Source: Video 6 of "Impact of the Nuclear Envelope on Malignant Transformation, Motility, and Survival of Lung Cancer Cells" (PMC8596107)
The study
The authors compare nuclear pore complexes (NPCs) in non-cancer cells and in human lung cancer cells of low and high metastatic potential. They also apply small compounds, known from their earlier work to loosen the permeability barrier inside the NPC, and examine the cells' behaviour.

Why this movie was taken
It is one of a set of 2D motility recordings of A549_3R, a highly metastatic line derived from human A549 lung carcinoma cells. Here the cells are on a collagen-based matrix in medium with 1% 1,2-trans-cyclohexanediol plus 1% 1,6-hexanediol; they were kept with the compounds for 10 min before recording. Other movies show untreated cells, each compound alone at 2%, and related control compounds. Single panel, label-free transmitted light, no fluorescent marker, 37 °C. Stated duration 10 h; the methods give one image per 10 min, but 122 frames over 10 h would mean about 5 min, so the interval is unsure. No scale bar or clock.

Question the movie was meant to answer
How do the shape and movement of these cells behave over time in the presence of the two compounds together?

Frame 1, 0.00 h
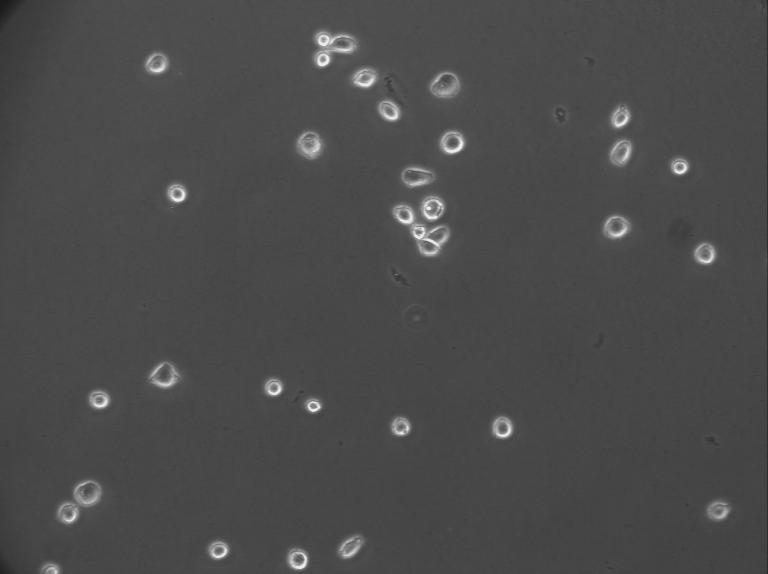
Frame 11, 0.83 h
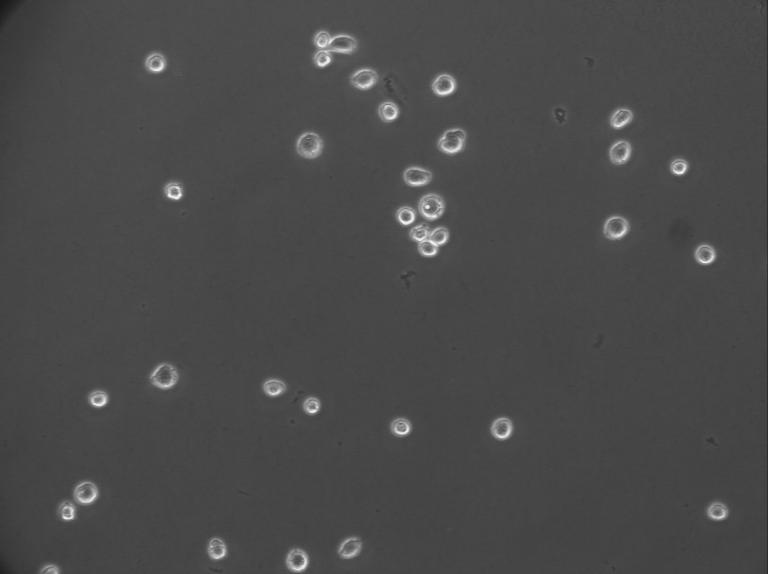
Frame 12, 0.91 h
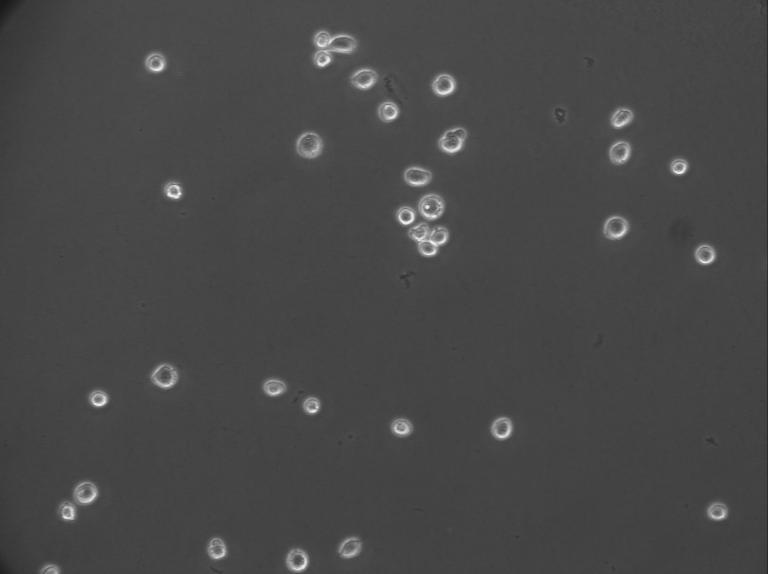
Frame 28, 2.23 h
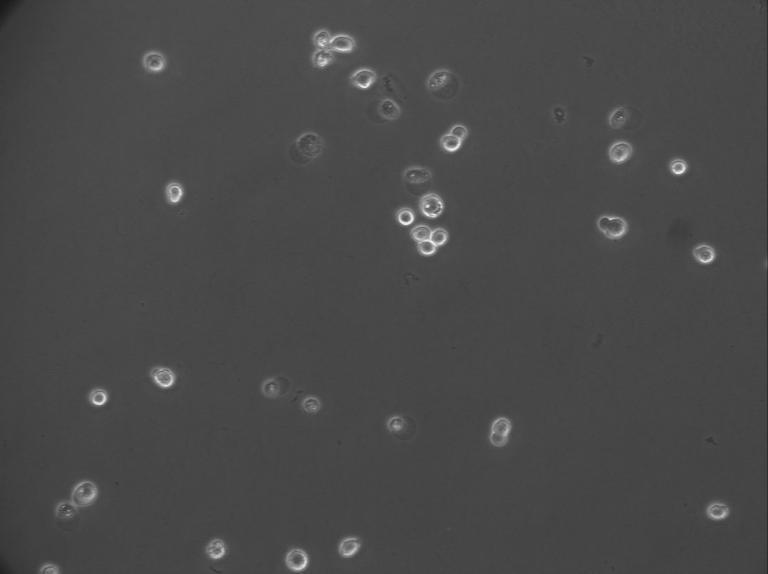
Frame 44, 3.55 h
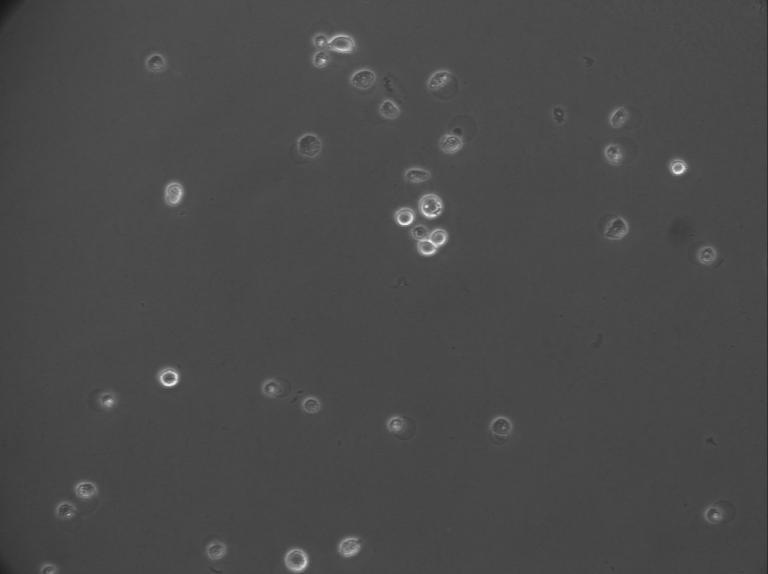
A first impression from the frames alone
Cells that began in contact make up most of the survivors. Seen: four of the six cells still phase-bright at the end (tapered cell, large round cell, touching pair) began in the two tight clusters. By my count those clusters hold only about eight of 34 cells, so about half of the clustered cells survive against about two of 26 isolated cells. The notes stress that touching neighbours die independently, which is true of the timing, but they miss this enrichment in final survival. Inference: contact may give junctional survival signals, residual anchorage, shared volume or ion control, or less exposed membrane. Clusters may also be clonal patches of tougher cells. The numbers are small, the pattern was found after the fact, and members of a cluster are not independent.

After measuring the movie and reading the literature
Clustered cells' apparent survival edge is not demonstrated
In one field of drug-treated lung cancer cells, four of the six (of 34) cells still optically intact after ten hours began in two small clusters, but a third touching pair was lost on the usual schedule and the excess is too small, and too dependent on one cluster, to show that contact protects cells.

In this recording A549_3R cells sit in 1% 1,2-trans-cyclohexanediol plus 1% 1,6-hexanediol. They round up, and most then abruptly lose phase contrast. The file plays the same 61 frames twice; at the published 600 s interval one pass is 10 h.

The first reader saw that cells which began in contact supply most of the cells still bright at the end. As a count of two chosen clusters this is right. Of 34 traced cells, 28 show a sharp fall and six do not. Four of the six were in the trio and the central five: 4 of 8 against 2 of 26, Fisher p = 0.018.

As a statement about contact it does not hold. The 26 include a third touching pair, and both of its cells are lost, at about frames 25 and 29. Counting all three groups gives 4 of 10 against 2 of 24, log-rank p = 0.11. The large round survivor has a gap round it in frame 1; counting only truly touching cells gives 3 of 9 against 3 of 25, p = 0.31. Treating clusters as units gives p = 0.22, and without the central five nothing remains (1 of 5 against 2 of 24). Grouped cells that are lost are not lost later, and neighbour distance does not predict timing (rho = -0.07).

The other movies cannot settle it. The 2% hexanediol field has comparable losses but no touching cells; 7 of 38 non-touching cells stay bright, mostly toward the field edge. In 2% 1,2-TCHD 30 of 31 traces keep their contrast, so there is no loss to protect against. The three remaining movies show none by eye.

The likeliest account is chance in one group on top of cell-to-cell variation. Two results lean the other way: the original split, and neighbours' closer loss ranks in this movie (p = 0.022; not in hexanediol, p = 0.24). Kinship could give the latter; sister cells share time-to-death in another system. Neither kinship, junctions nor viability was tested.

Contact-dependent survival is well known in anoikis and ferroptosis, so a true effect would be a new case of a known kind. The passages and figures of the paper that I read hold no contact analysis. Its Figure 5 panel for this treatment, captioned 10 h, looks by eye like an early frame of this movie; that matters more to readers than the contact pattern.

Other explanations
1. Kinship or shared local state (about 15%): neighbours are recent sisters with similar tolerance. For: the surviving pair share a flat interface in frame 1; two trio cells drop at frame 28; neighbour rank agreement p=0.022; sister leukaemia cells have correlated time-to-death under drug. Against: no division is recorded, trio splits 1 to 2, no rank agreement in HD (p=0.24). Needs lineage tracking before treatment: not possible here.
2. Real contact protection (about 8%). For: 4/8 versus 2/26; contact protects in other death settings; the paper's Fig. S3 shows a large ROS rise with the combination and with 1,6-HD, so an oxidative, contact-sensitive death is conceivable, but ferroptosis was not tested. Against: lower-left pair 0/2, no delay in grouped losses, no distance effect, cluster-level p=0.22. Needs blocking or plating experiments: not possible here.
3. Cell size or starting brightness (under 5%): area rho=0.05, p=0.77; starting contrast rho=0.33, p=0.054, so brightness is not fully excluded (segmentation of the touching pair is poor).
4. Position in field: none here (rho=0.00 with distance from centre), but HD survivors lie toward the periphery (post hoc p=0.0007).
5. Imaging artefact from bright neighbours: rejected by eye, the surviving cells keep bright rims to frame 61.

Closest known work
Nearest opened: PMC8471828 (passages), a review stating that cell-cell contacts protect several cell lines from ferroptosis, through E-cadherin/Hippo-YAP in some. Same: contact and survival. Different: confluence and ferroptosis inducers, not sparse cells in diols. What would be left as new is only contact protection under 1,6-HD plus 1,2-TCHD, which these data do not establish.
PMC2864199 (passages): CD147/E-cadherin contacts protect an HEK293 subclone from anoikis; suspension culture, no diols.
PMC6303304 (passages): correlated time-to-death of sister leukaemia cells under vincristine; bears on kinship.
PMC8369800 (passages): 1.5% 1,6-hexanediol not toxic to mouse ES cells up to 30 min, 5-10% toxic; passages read have no contact analysis.
Not opened, abstract openings only: PMC12373837 (Hippo and shielding of adjacent lung cancer cells from ferroptosis), PMC10376917 and PMC7898662 (hexanediol effects).
None of the hits of my seven searches, judged by openings, linked contact with survival in these diols.

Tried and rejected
Nearest-neighbour distance, distance from field centre, x, y and area as predictors of time of loss: none in this movie. Starting contrast: rho=0.33, p=0.054, not claimed. Neighbour rank agreement: p=0.022 here, 0.24 in HD; one of several uncorrected tests, not claimed. HD edge effect: post hoc, not claimed. Drift, and masking by bright neighbours: rejected. In HD one bright irregular body was left out as not clearly a cell, and one cell at (473,68), scored lost at about frame 48, ends with high contrast (73 against a typical 30-55), so its scoring is uncertain.

